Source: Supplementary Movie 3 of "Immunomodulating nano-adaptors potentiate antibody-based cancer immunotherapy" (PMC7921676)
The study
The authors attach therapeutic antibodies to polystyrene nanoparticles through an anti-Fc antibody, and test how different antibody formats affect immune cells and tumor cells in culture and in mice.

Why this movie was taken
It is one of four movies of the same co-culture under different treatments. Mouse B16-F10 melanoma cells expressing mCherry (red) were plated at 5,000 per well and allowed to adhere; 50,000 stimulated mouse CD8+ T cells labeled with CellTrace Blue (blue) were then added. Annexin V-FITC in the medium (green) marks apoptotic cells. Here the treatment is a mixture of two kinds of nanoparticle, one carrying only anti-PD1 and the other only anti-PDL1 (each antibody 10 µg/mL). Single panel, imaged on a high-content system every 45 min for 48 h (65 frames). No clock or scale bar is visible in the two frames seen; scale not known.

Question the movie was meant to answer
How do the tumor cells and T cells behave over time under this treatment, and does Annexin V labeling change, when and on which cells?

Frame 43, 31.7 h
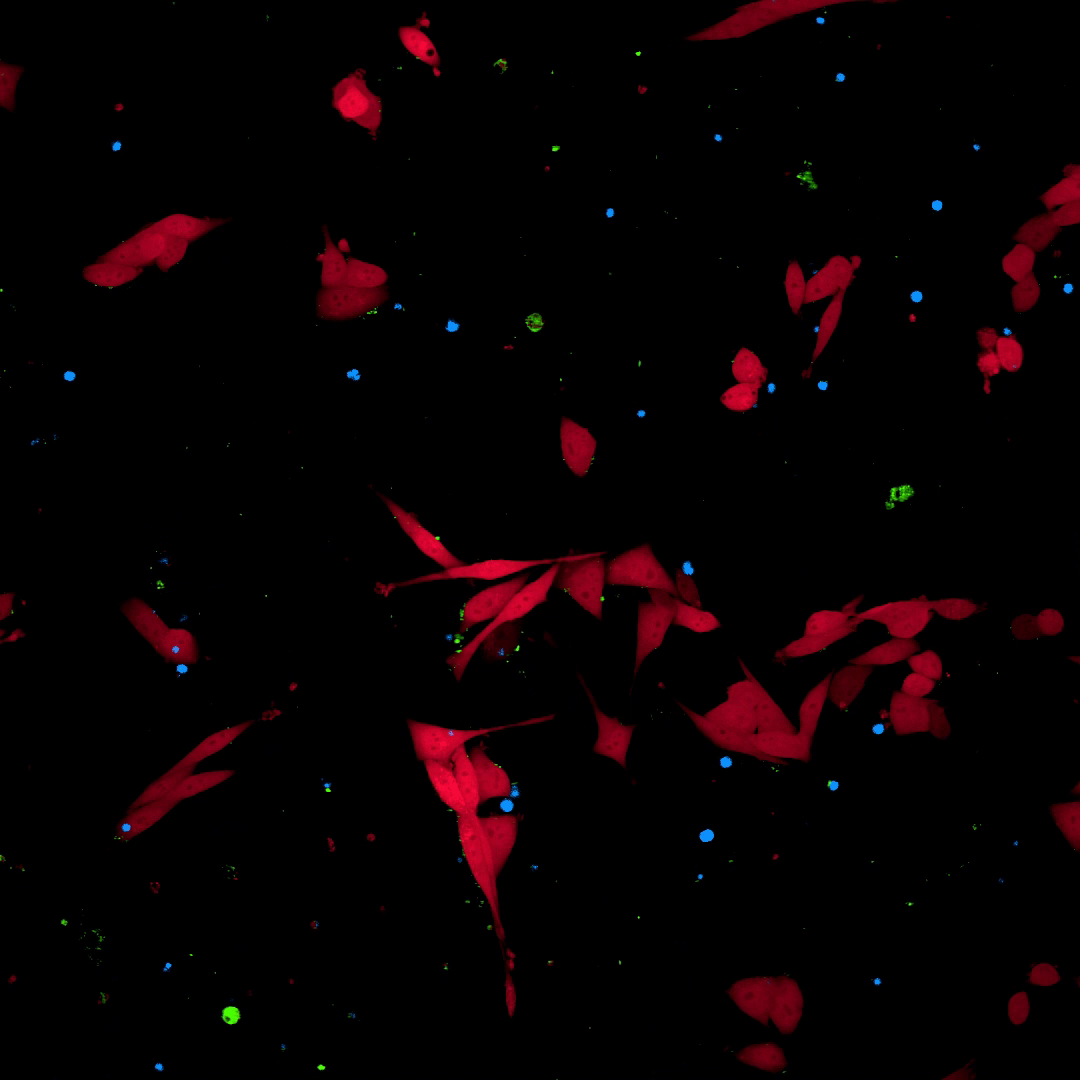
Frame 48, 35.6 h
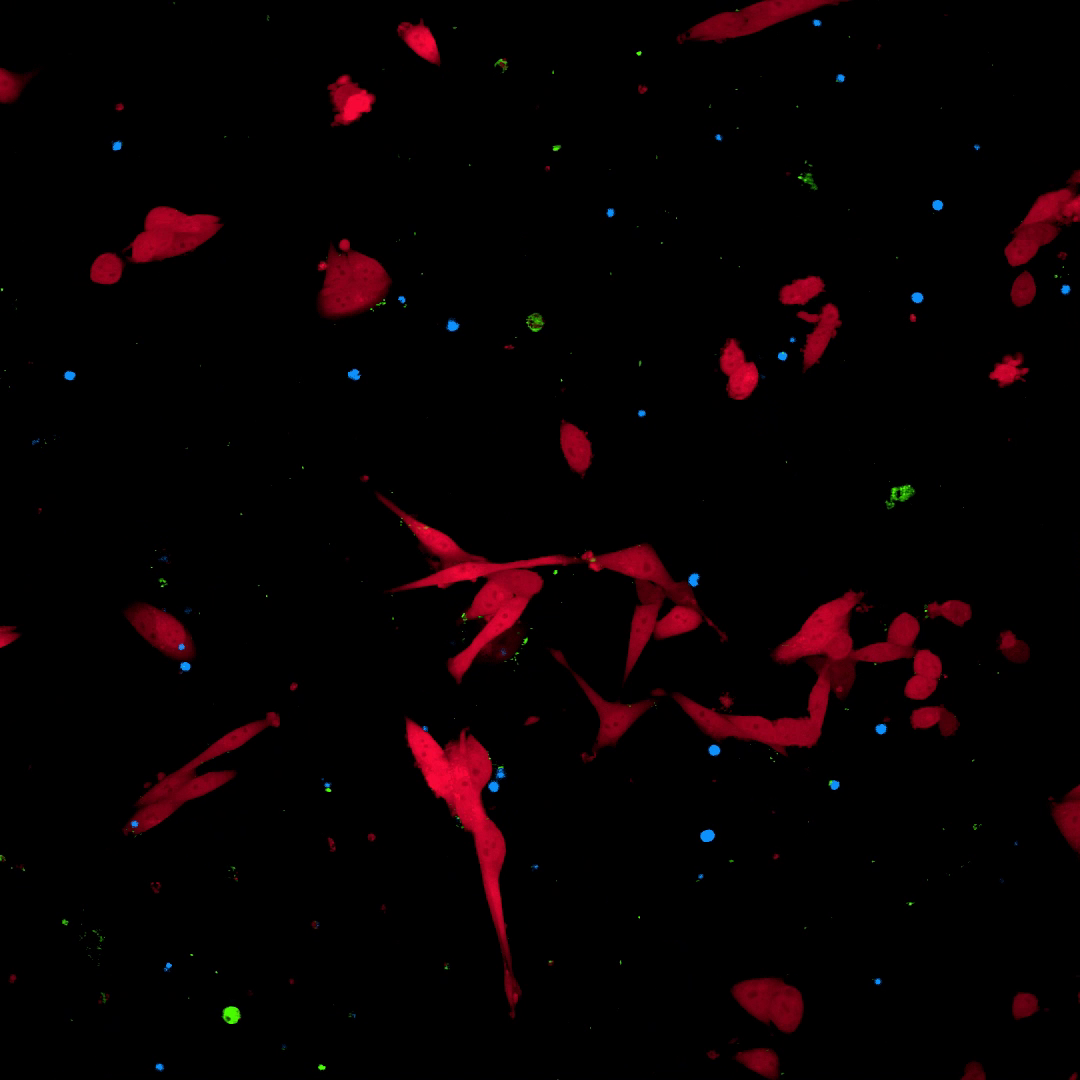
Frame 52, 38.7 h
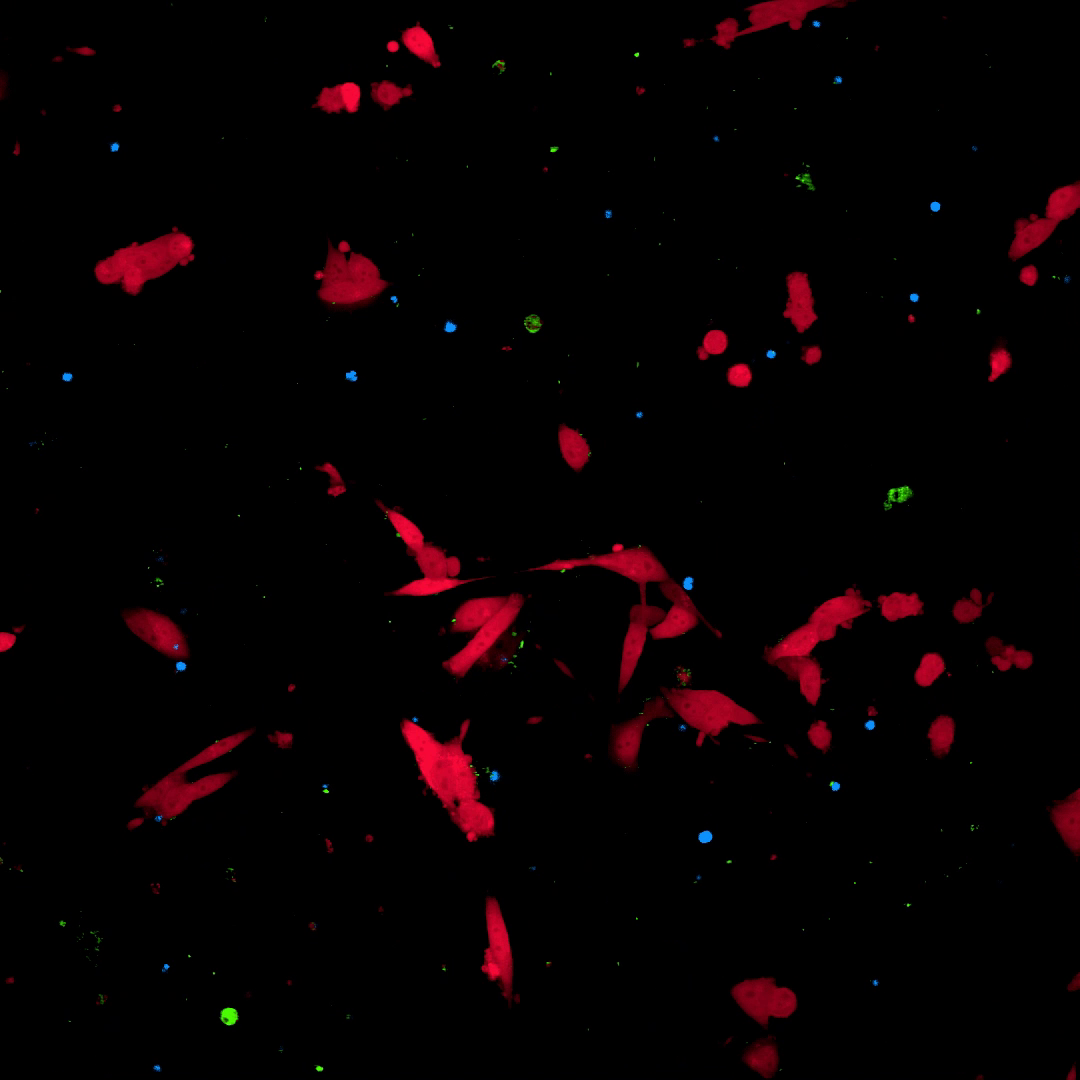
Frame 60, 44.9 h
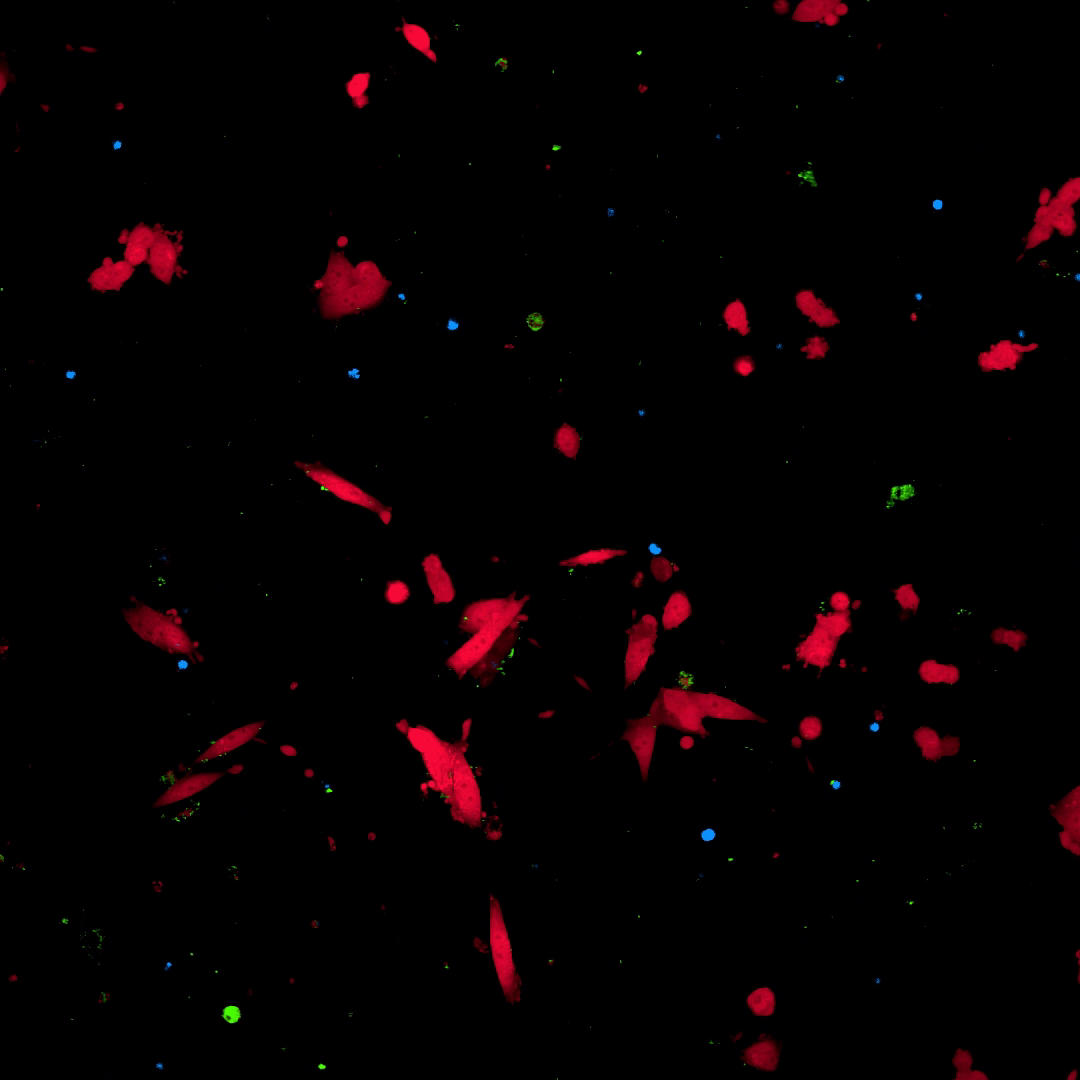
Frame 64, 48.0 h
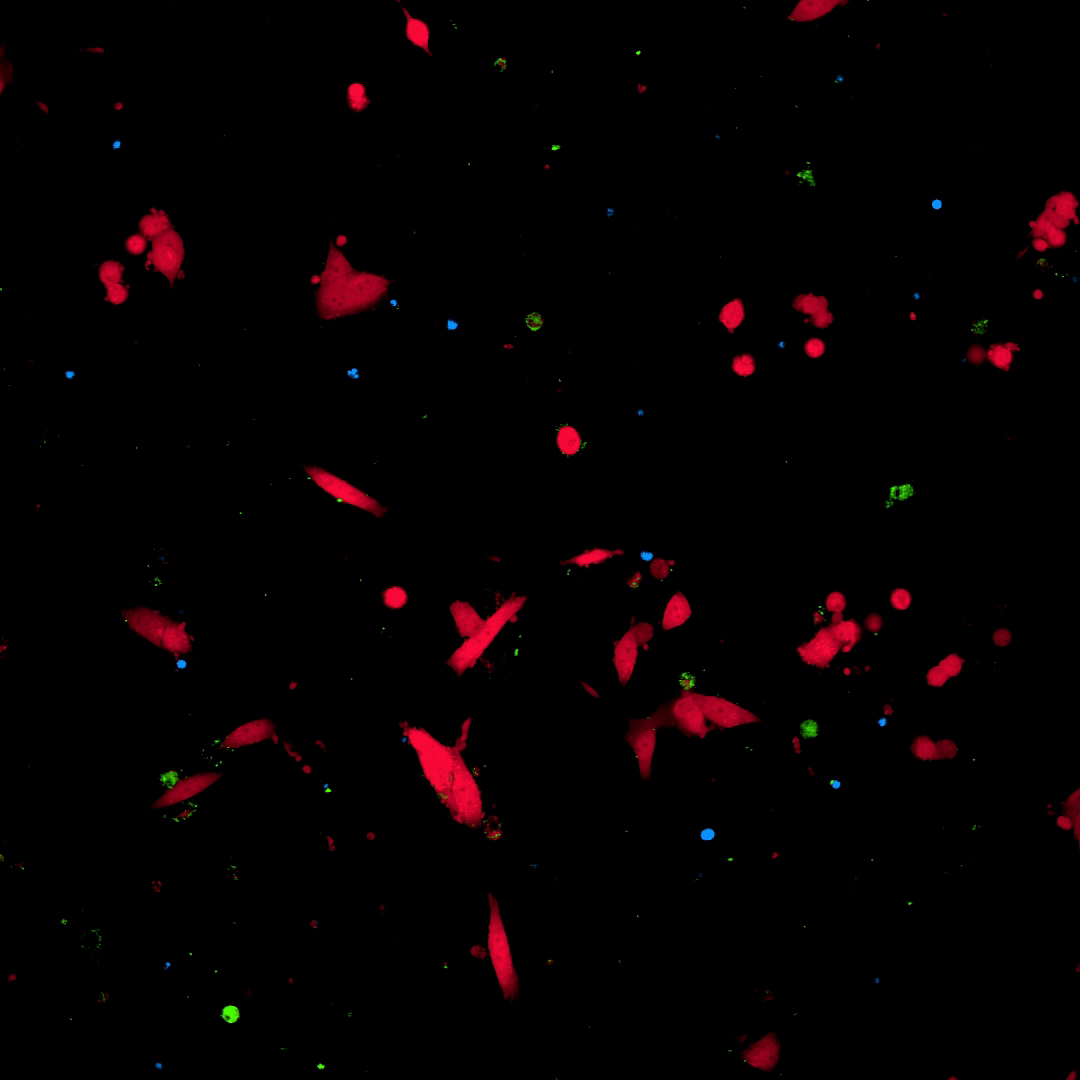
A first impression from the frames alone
Tumor cells lose mCherry abruptly and become strongly Annexin V-positive mostly afterwards. Seen: several blebbing or rounded cells keep bright mCherry, lose it within about one frame, and their remains then gain Annexin V. The rounded cell right of the lower-central mass is the clearest case: intact at 44.9 h, only faint scraps at 46.5 h, a labelled body in its place at 48.0 h. One left-group cell was edge-labelled first, so the order is not universal. Known: classical apoptosis usually exposes phosphatidylserine before the membrane fails, while lytic death lets Annexin V reach inner-leaflet lipid after rupture. Inference: much of the death here may be lytic, such as perforin-type lysis, gasdermin-dependent death or necroptosis, so an early Annexin V readout would undercount killing.

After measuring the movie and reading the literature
Dying tumor cells burst before Annexin label appears
In four of six dying melanoma cells that could be followed in this movie, the red cell protein vanished between two frames with no visible death label beforehand, and the label came later or hardly at all; which death pathway caused this was not tested.

What cannot be tested comes first: no movie carries a caspase reporter or impermeant dye, frames are 45 min apart, and the displayed green is clipped near zero. The pathway is therefore open.

What is seen: late in Movie 3, tumor cells bleb and round up, then lose cytosolic mCherry between two frames. Among six cells with traceable remains, four (A, D, E, F) showed no whole-cell Annexin before the loss, one (B) had a few puncta first, and one (C) had a row of edge puncta first. Only A and B became strongly green. The best cell, right of the lower-central mass, is a bright sphere for about 5.4 h. Its red drops from 153 to 1 at frame 62 with green at 0, and green then reaches 27 and 68. Fading, editing and colour masking do not explain it.

It repeats in Movie 4. Of 14 round objects tracked to red loss, 12 had at most 4.5% green cover at the last red frame; 8 of 14 later reached 10% and 6 did not. Some spheres there carried rim puncta first. The control movies mostly show growth, and a few candidate places in them were not inspected.

What is inferred: one-step loss of a cytosolic protein means the membrane failed, not that death was lytic from the start. Ruptured remains should bind Annexin at once, yet A, D and E took about two to four frames and D, E and F stayed nearly unlabelled. The label is weak or slow here, so its absence beforehand says little about phosphatidylserine. I favour late lysis after blebbing (0.55) over primary lytic death (0.25).

Against my reading: A stayed unlabelled longer than that lag; published live imaging finds Annexin before membrane dyes, in DMEM, the medium these tumor cells were kept in; and puncta over red are commoner in the growing IgG control. Immediate T-cell lysis looks unlikely for A, D, E and F, but three of those windows are only three frames long.

The source paper displays the same switch in Fig. 3l and calls it apoptosis. Its viability score also uses cell phenotype, so undercounting is not shown. What is new is the order and the counts, a methods caution rather than a mechanism. An impermeant dye, a caspase reporter and faster imaging would decide.

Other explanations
1. Primarily lytic death (gasdermin E, necroptosis), about 0.25. For: smooth spheres, abrupt loss of cytosol, no label before in 4 of 6. Against: blebbing beforehand, C labelled first, remains poorly labelled. Untested.
2. Lysis by a T cell touching at that moment, about 0.05 for A, D, E, F. No blue above threshold within 30 px in the tracked frames (8 for A, only 3 each for D, E, F). Limits: dye fades (11,237 to 845 blue px), the windows are short, blue cells lie near the E mass earlier, and some Movie 4 cells have attached T cells.
3. Detachment or focus loss, about 0.05 for the six, which leave remains in place; likely for losses without remains.
4. Bleaching, splicing or red hiding green, about 0.03.
5. Other or mixed causes, including nanoparticle toxicity without T cells, about 0.07; no such control movie exists.

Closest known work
Nearest opened: PMC7921676 (source), whose Fig. 3l already displays red loss with Annexin gain; only the per-cell order and counts are new here.
PMC12697764 (passages opened): toxin-treated HeLa bleb, are Annexin-positive by 8 h and 7-AAD-positive from 24 h. Same: blebbing then membrane failure. Differs: label first, no T cells.
PMC5261025 (passages opened): Annexin precedes DRAQ7 and YOYO3 in MEFs. Differs in order, which speaks against my reading unless the label here is weak; DMEM sufficed, RPMI needed CaCl2.
PMC3171411 (passages opened): perforin and CTLs cause rapid Annexin binding with PI excluded or low, dimmer than necrotic cells. Differs: seen early here only as puncta or not at all.
Abstract only: PMC9043813 (FRET assay separating apoptosis, secondary and primary necrosis under human CD8 T cells), PMC8323222 (NK necrotic versus apoptotic killing), PMC8410835 (additive CTL hits), PMC13670589 (stages of B16 killing by CD8 T cells), PMC7794676 (gasdermin review).

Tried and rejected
Pixel-level red-loss detector: 985 mostly motion-driven regions, 12 with green; it ran out of memory before the other movies. Persistent-round-object detector: 11, 7, 9 and 17 candidates in Movies 3, 1, 2, 4, many of them moving cells, so not lysis rates; in Movie 3 only A and, weakly, D and E gained green among the 11. Backward tracing from green bodies: lags of both signs, confounded by moving neighbours, output cut; not used for order, but it does not exclude label-first cells. Movie 4 'red objects' with over 20% green rejected because the green display colour contains red. B could not be auto-tracked; C was judged by eye only. Movie 4 has 99 frames but 40 unique images, so its clock is uncertain. No tool calls were left to inspect the control-movie candidates.

